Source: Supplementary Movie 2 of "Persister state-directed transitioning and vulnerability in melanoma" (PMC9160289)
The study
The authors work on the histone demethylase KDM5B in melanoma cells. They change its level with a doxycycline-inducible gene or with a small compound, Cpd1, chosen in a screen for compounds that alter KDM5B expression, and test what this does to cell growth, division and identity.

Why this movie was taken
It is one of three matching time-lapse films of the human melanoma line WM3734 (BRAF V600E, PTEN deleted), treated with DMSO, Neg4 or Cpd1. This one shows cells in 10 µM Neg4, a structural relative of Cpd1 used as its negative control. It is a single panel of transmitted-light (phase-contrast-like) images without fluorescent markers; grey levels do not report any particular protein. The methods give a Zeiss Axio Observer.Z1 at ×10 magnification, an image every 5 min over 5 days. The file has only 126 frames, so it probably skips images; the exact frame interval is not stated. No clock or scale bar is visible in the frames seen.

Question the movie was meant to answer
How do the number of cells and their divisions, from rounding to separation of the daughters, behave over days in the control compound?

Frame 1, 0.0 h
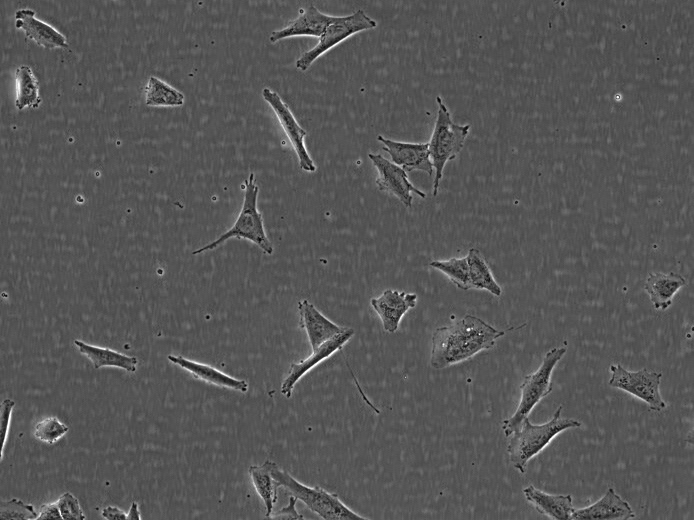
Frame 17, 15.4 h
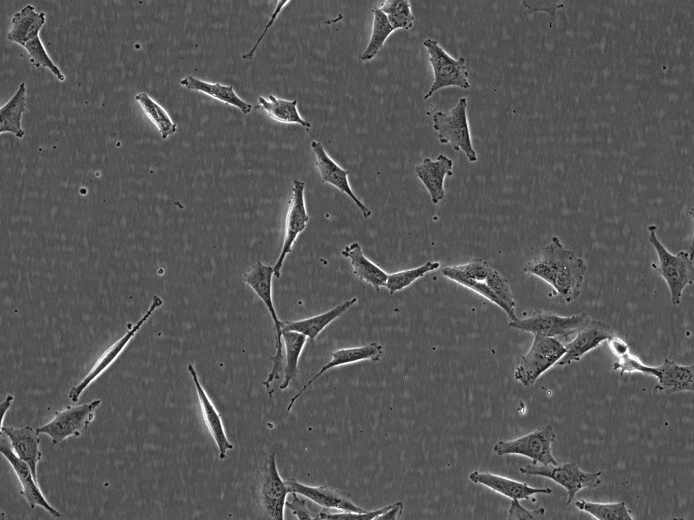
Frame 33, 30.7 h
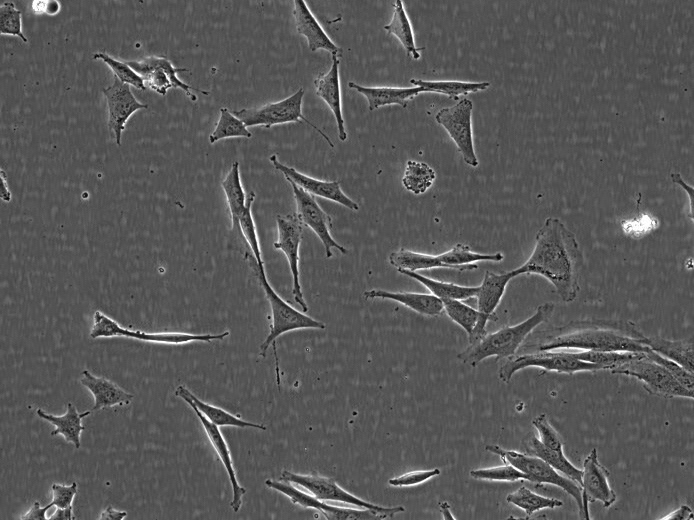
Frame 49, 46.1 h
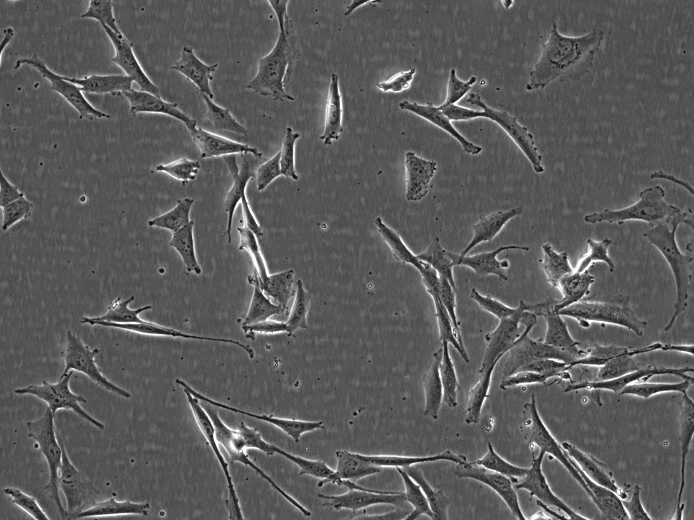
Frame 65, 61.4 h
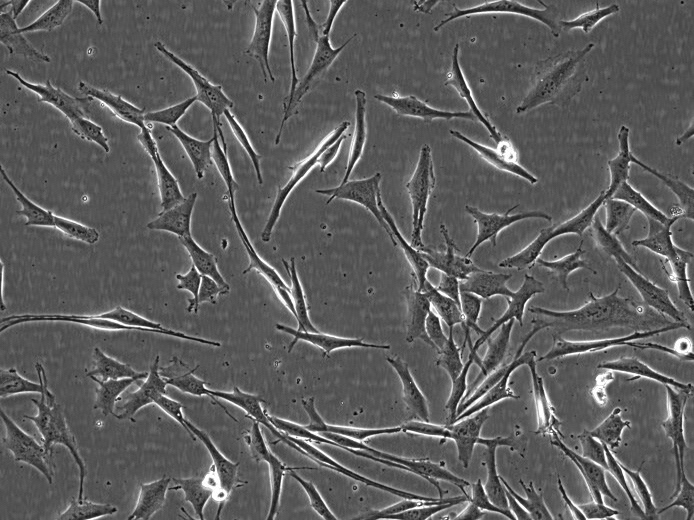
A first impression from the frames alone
Isolated cells hold a compact, scalloped, granular state for hours, then spread and later round brightly. Seen: the isolated cell is a compact rosette with a scalloped edge at 16.3 h and in many frames from 30.7 to 40.3 h. It becomes triangular by 44.2 h, and a bright multilobed cluster stands there at 50.9 h, followed by spindles. A second rosette in the upper-left group at 40.3 h is replaced by a triangular cell at 44.2 h, and bright bodies are nearby at 48.0 h. The state is not the smooth bright ball of mitosis. Inference: this may be a reversible, poorly spread interphase state with ring-like ruffling or blebbing, and it may go with delayed division. It is a candidate for a visible slow-cycling state, but nothing here reports KDM5B. Identity of the second cell is less certain.

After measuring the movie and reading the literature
Two melanoma cells shrink, spread, then round up
In a control-treated melanoma film, two of two cells followed by eye pulled in to a small knobbly disc (one for about 13 hours, one for 2 to 3 hours), spread out again and later rounded up as for division, so the state is reversible and not death; what triggers it, and whether it slows the cell cycle, remain untested.

First, what is missing. The claim that this compact state slows the cell cycle needs many sister pairs; only one was complete, so it is untested. The claim that losing contact triggers it was tested, and the result was mostly null.

What is seen is solid but narrow. Two of two cells named by the first reader become small, granular and scalloped, spread again, and later round up brightly.

The focal cell is born from a mother round at frame 4. It alternates between a spread shape against its sister and a compact one after separation. In frames 33-46, about 13 hours, it is a nearly round disc (1538-1657 px in frames 33-41, few bright pixels). It spreads at 47 and is a bright multilobed body at 54. Continuous tracking excludes death and replacement. It is equally still when spread in 47-53, so stillness is not special to the rosette. The second cell, most probably one cell throughout, is a full rosette only in frames 42-44, then rounds at 50 and gives two daughters.

One hand-picked cell in DMSO and one in Cpd1 also retract and re-spread, but neither was followed to division. No other 13-hour rosette was found.

Contact loss preceded compaction in 3 of 3 separations of the focal cell. Across three films, without that cell, compact objects were 4 of 163 beside a close neighbour and 57 of 465 with a wider gap. Against this, compact objects were no commoner beyond 25 px, the second cell was often granular while touching neighbours, and the focal cell re-spread without visible contact. Weak attachment at that spot remains possible.

The slow-cycling reading is weak. The focal cell rounded about 15 hours after its sister (48 against 33 h), one pair of one. The second cell took about 39 hours with only 2-3 as a rosette. A scalloped neighbour divided an hour or so after its scalloped phase, birth unseen. In other lines, drug-induced rounding in G1 does not block S phase. Control cycles in the paper vary widely, in another line. Nothing here reports KDM5B.

After frame 54 the daughters cannot be told apart; two parallel bodies appear near 75-79. Apposed sisters are likeliest; failed separation is not excluded.

The paper uses these films for counts and division times; the text searched, Fig. 3 and Supplementary Fig. 7 do not show the state. The nearest opened paper describes reversible, still rounding with ruffled edges in RhoB-depleted cells. What is new is one long, lineage-tracked case in unmodified melanoma cells.

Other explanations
1. Visible slow-cycling state (about 10% as a real link with cycle length; under 3% as KDM5B-related). The needed test, rosette hours against intermitotic time within many sister pairs, could not be run: only 1 sister pair was complete. For: in that 1 of 1 pair the rosette cell divided about 15 h later (48 against 33 h). Against: the second cell, with only 2-3 h as a rosette, still took about 39 h; its sister leaves through the top edge near frame 25; direction of cause is unknown; 1 scalloped neighbour (frames 10-14) divided at 15, though its birth was not seen; retracted cells also occur in DMSO.
2. Dying cell replaced by an immigrant (under 3%): excluded for the focal cell by continuous tracking; unlikely for the second.
3. Prolonged mitosis as the rosette (under 5%): it is flat, with 0-3% bright pixels in 33-46 against 23% at 54.
4. Weak attachment, substrate or medium effect (about 30%, can coexist with the narrow claim): the cell stayed at one spot both as rosette and when re-spread; one field cannot separate this from contact loss.
5. Abnormal outcome of the frame-54 rounding. From 56 to about 73 one spindle-shaped outline with a bright seam is seen, and two parallel bodies by about 75-79. Apposed sisters are likeliest (similar seam between DMSO sisters at frame 13), but failed separation, or an immigrant as the second body, is not excluded.
6. Drift, focus or repeated frames: rejected.

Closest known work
Nearest, opened in passages: PMC3376739. RhoB-depleted cells frequently round up during migration, make little net movement while round, keep active edge ruffling, then extend again. Same: reversible, still, compact state with ruffled edge. Different: knockdown phenotype. Left as new: the same kind of behaviour in unmodified WM3734, for about 13 h in 1 cell, with its birth and next rounding known.
PMC3535415 (passages read): N2A and CHO cells rounded in G1 by actin drugs still enter S phase, N2A at the same rate; this speaks against rounding alone delaying division, in other cells.
PMC4807848 (passages read): rapidly rounded spread cells store surface as bleb-like protrusions, a possible reason for the scalloped edge; there rounding is by detachment.
Search openings only, not opened: PMC10416804 and PMC4651903, rounded, blebbing amoeboid melanoma cells, which are migratory; PMC6299096, correlated sister-cell fates in a colon cancer line.

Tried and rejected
Contact loss as a rule: the release test was mostly null, and the second cell was often granular while touching neighbours. Automatic search for compact granular objects in frames 1-60: 29 Neg4, 11 DMSO, 32 Cpd1 hits. It found the focal cell in most rosette frames (positive control), but many other hits were ordinary small cells, so the counts were not used as a treatment effect. It missed the second rosette at 43-44, merged with a large cluster. Automatic mitosis listing was only a guide. Following the second cell's sister failed: it leaves by the top edge near frame 25, and the bright round body there in 26-37 cannot be shown to be the same cell. Failed cytokinesis after frame 54 was left undecided. DMSO against Neg4 cycle lengths were not compared statistically: 4 hand-tracked cells each.

